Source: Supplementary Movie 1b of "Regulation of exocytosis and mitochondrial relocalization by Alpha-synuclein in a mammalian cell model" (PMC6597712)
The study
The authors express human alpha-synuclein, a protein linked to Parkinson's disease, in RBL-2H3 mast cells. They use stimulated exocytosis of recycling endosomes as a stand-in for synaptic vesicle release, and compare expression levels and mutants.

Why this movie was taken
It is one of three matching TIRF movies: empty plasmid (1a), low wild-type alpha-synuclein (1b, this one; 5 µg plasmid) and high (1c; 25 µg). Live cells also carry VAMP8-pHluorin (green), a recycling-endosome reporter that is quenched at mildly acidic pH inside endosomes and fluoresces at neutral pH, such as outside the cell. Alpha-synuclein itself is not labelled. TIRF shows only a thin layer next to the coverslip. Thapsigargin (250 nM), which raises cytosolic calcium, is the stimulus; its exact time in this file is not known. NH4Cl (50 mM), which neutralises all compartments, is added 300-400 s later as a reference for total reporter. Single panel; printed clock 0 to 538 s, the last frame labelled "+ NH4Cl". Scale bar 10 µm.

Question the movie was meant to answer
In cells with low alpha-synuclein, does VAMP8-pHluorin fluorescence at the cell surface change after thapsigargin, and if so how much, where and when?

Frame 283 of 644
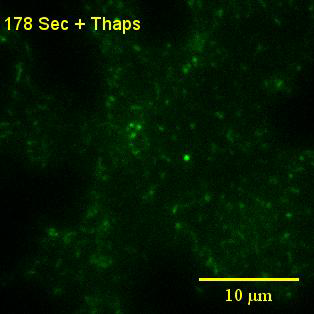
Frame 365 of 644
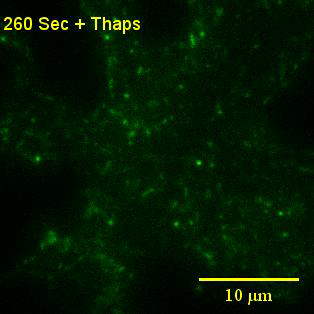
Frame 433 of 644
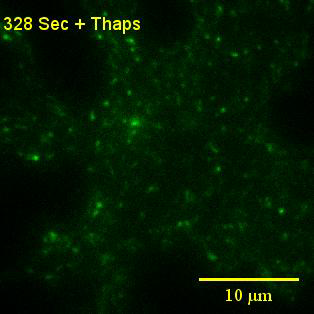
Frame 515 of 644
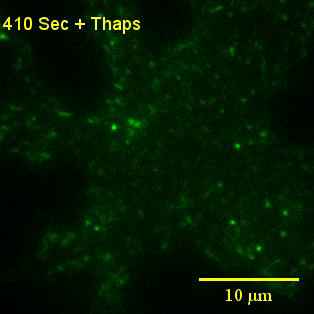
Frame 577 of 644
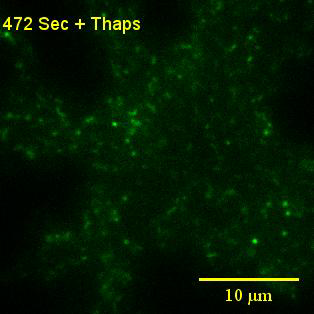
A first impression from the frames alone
The first spreading fusions come about 5 minutes after thapsigargin, close to when the matching empty-plasmid cells reportedly released in a wave. Seen: the only convincing fusion (316 s, with a halo) and a probable one (328 s, a soft cloud) fall within 12 s of each other after about 300 s with none. Both lie beside the same compartment. According to the summary, the empty-plasmid movie jumps at about 310-330 s. Inference: low alpha-synuclein may leave the trigger and its delay intact but let few carriers fuse, giving an abortive wave rather than a delayed one. That would point to a step at docking, priming or pore opening, not to calcium entry. There are only two events and one movie per condition, and the match in clocks could be chance.

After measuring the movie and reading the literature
Rare fusions are real but not synchronised
In one cell with a little alpha-synuclein, the two vesicle fusions near 5 minutes are real, but 7 of the 9 flashes I list fall at other times and other cells release at quite different times, so they are not good evidence of an "abortive wave".

What cannot be tested comes first: calcium was not imaged and there is one thapsigargin TIRF cell per dose, so this movie cannot separate calcium entry from docking, priming or pore opening.

When a recycling endosome carrying VAMP8-pHluorin fuses, its reporter lights up and then spreads in the surface membrane. The first reader saw two such flashes in the low alpha-synuclein cell, 12 s apart, about five minutes after thapsigargin, and linked them to the control cell's release wave.

The flashes are there. At 316-320 s a spot appears, dims, and the ring around it brightens while the summed signal is retained. At 328 s a spot becomes a round cloud above random sites, but about 5.4 µm from the compartment. Brightening of the compartment itself is recurrent traffic.

They are probably neither first nor alone. I list 9 candidate flashes in this one cell, 2 unmistakable (318, 362 s), 4 probable and 3 weak. Three of 9 precede the pair (146, 176, 206 s) and 4 of 9 follow it. The cell-wide signal creeps up; its biggest 20 s step is 1.4 grey levels, against 43 in the control.

The evidence is not one-sided. Two of 9 events inside the control's 20 s wave has P=0.053, and 2 of the 6 stricter events P=0.024, though the window was chosen after seeing the pair; the largest small step also falls at 326 s. The lack of strong detector hits before thapsigargin is not significant (P=0.09), so the flashes may be partly spontaneous. My count also differs from the authors' 8 in a smaller area. I therefore lowered my confidence.

The clock match is weak. The control flashes at 84 and 106 s and steps at 220-246 s before its main wave; the high-dose cell doubles at 53 s. In the paper's Fig. 3b the control average rises well before 310 s, and the low wild-type trace is flat. In the antigen movies, 3 of 3 control cells rise, at different times, and 0 of 4 low-dose cells step.

The ordinary part is in print: the authors counted these flashes, 8 at low dose at 0.02 per second against 0.68 in control, and propose that docked vesicles are held before priming or fusion. Their plot starts at the first event; I could read only its legend.

Best reading: scattered rare fusions in an inhibited cell (about 70%); abortive wave about 10%. Many cells with a red calcium indicator would decide it.

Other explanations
(1) Abortive wave: trigger and delay intact, few carriers fuse (about 10%). For: 2 of 9 (or 2 of 6) events at 316-328 s, P=0.053 (0.024), post hoc; +1.4 step at 326 s; control main wave then. Against: 7 of 9 events at other times; control itself flashes at 84-106 s and steps at 220-246 s; high-dose cell at 50-75 s; Fig. 3b control rises before 310 s.
(2) Weak or late calcium rise in this cell, or release not stimulated at all (about 17%). For: release time differs several-fold between the three TIRF cells; pre/post difference in detector hits not significant (P=0.09). Against: calcium not measured; population inhibition is strong at n=55.
(3) Artefact of compression, focus or moving spots (about 3% for 316 and 362 s; about 30% for each weaker event). Against: signal spreads and is retained, change is local, frames are not duplicated there.
(4) Brightening of the compartment itself at file 427-441 is traffic of resident spots, not fusion; it recurs at 227-231 and 519-539.

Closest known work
Nearest opened: PMC6597712 (source): same movie, same events, 8 counted, same post-docking proposal; what is left over is only the time of the events after thapsigargin, in one cell. PMC6437117 (opened in passages): purified fusion assay, alpha-synuclein promotes docking without changing bilayer merger, opposite sign, no cells; its text and list cite Larsen et al. on a late step of exocytosis in PC12 and chromaffin cells. PMC6674868 (id guessed from that list): not in the open collection. Not opened, abstracts only: PMC8326570 (fusion pore expansion in vitro), PMC10242118 (sperm, post-fusion step). In my searches I saw none testing delay against number of fusions per cell.

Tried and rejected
An opening-based flash detector was dominated by arriving bright spots and was useless for timing. The eight-sector ring detector ranks the visible 316 s event first and finds control flashes, but also takes tubules, so its counts alone are not used. Compartment brightening at file 427-441 rejected as fusion. Percent of NH4Cl rejected: saturated. Pre/post comparison of detector hits rejected as evidence of stimulation (P=0.09). Confocal movies 2a and 2b: 3 control cells reach half-rise at movie frames 53, 74, 75 (2 s apart each, antigen at about frame 10), 4 low-dose cells never; a different stimulus and no single fusions resolved, so used only for the spread of timing. Page view of Supplementary Fig. 11 failed.

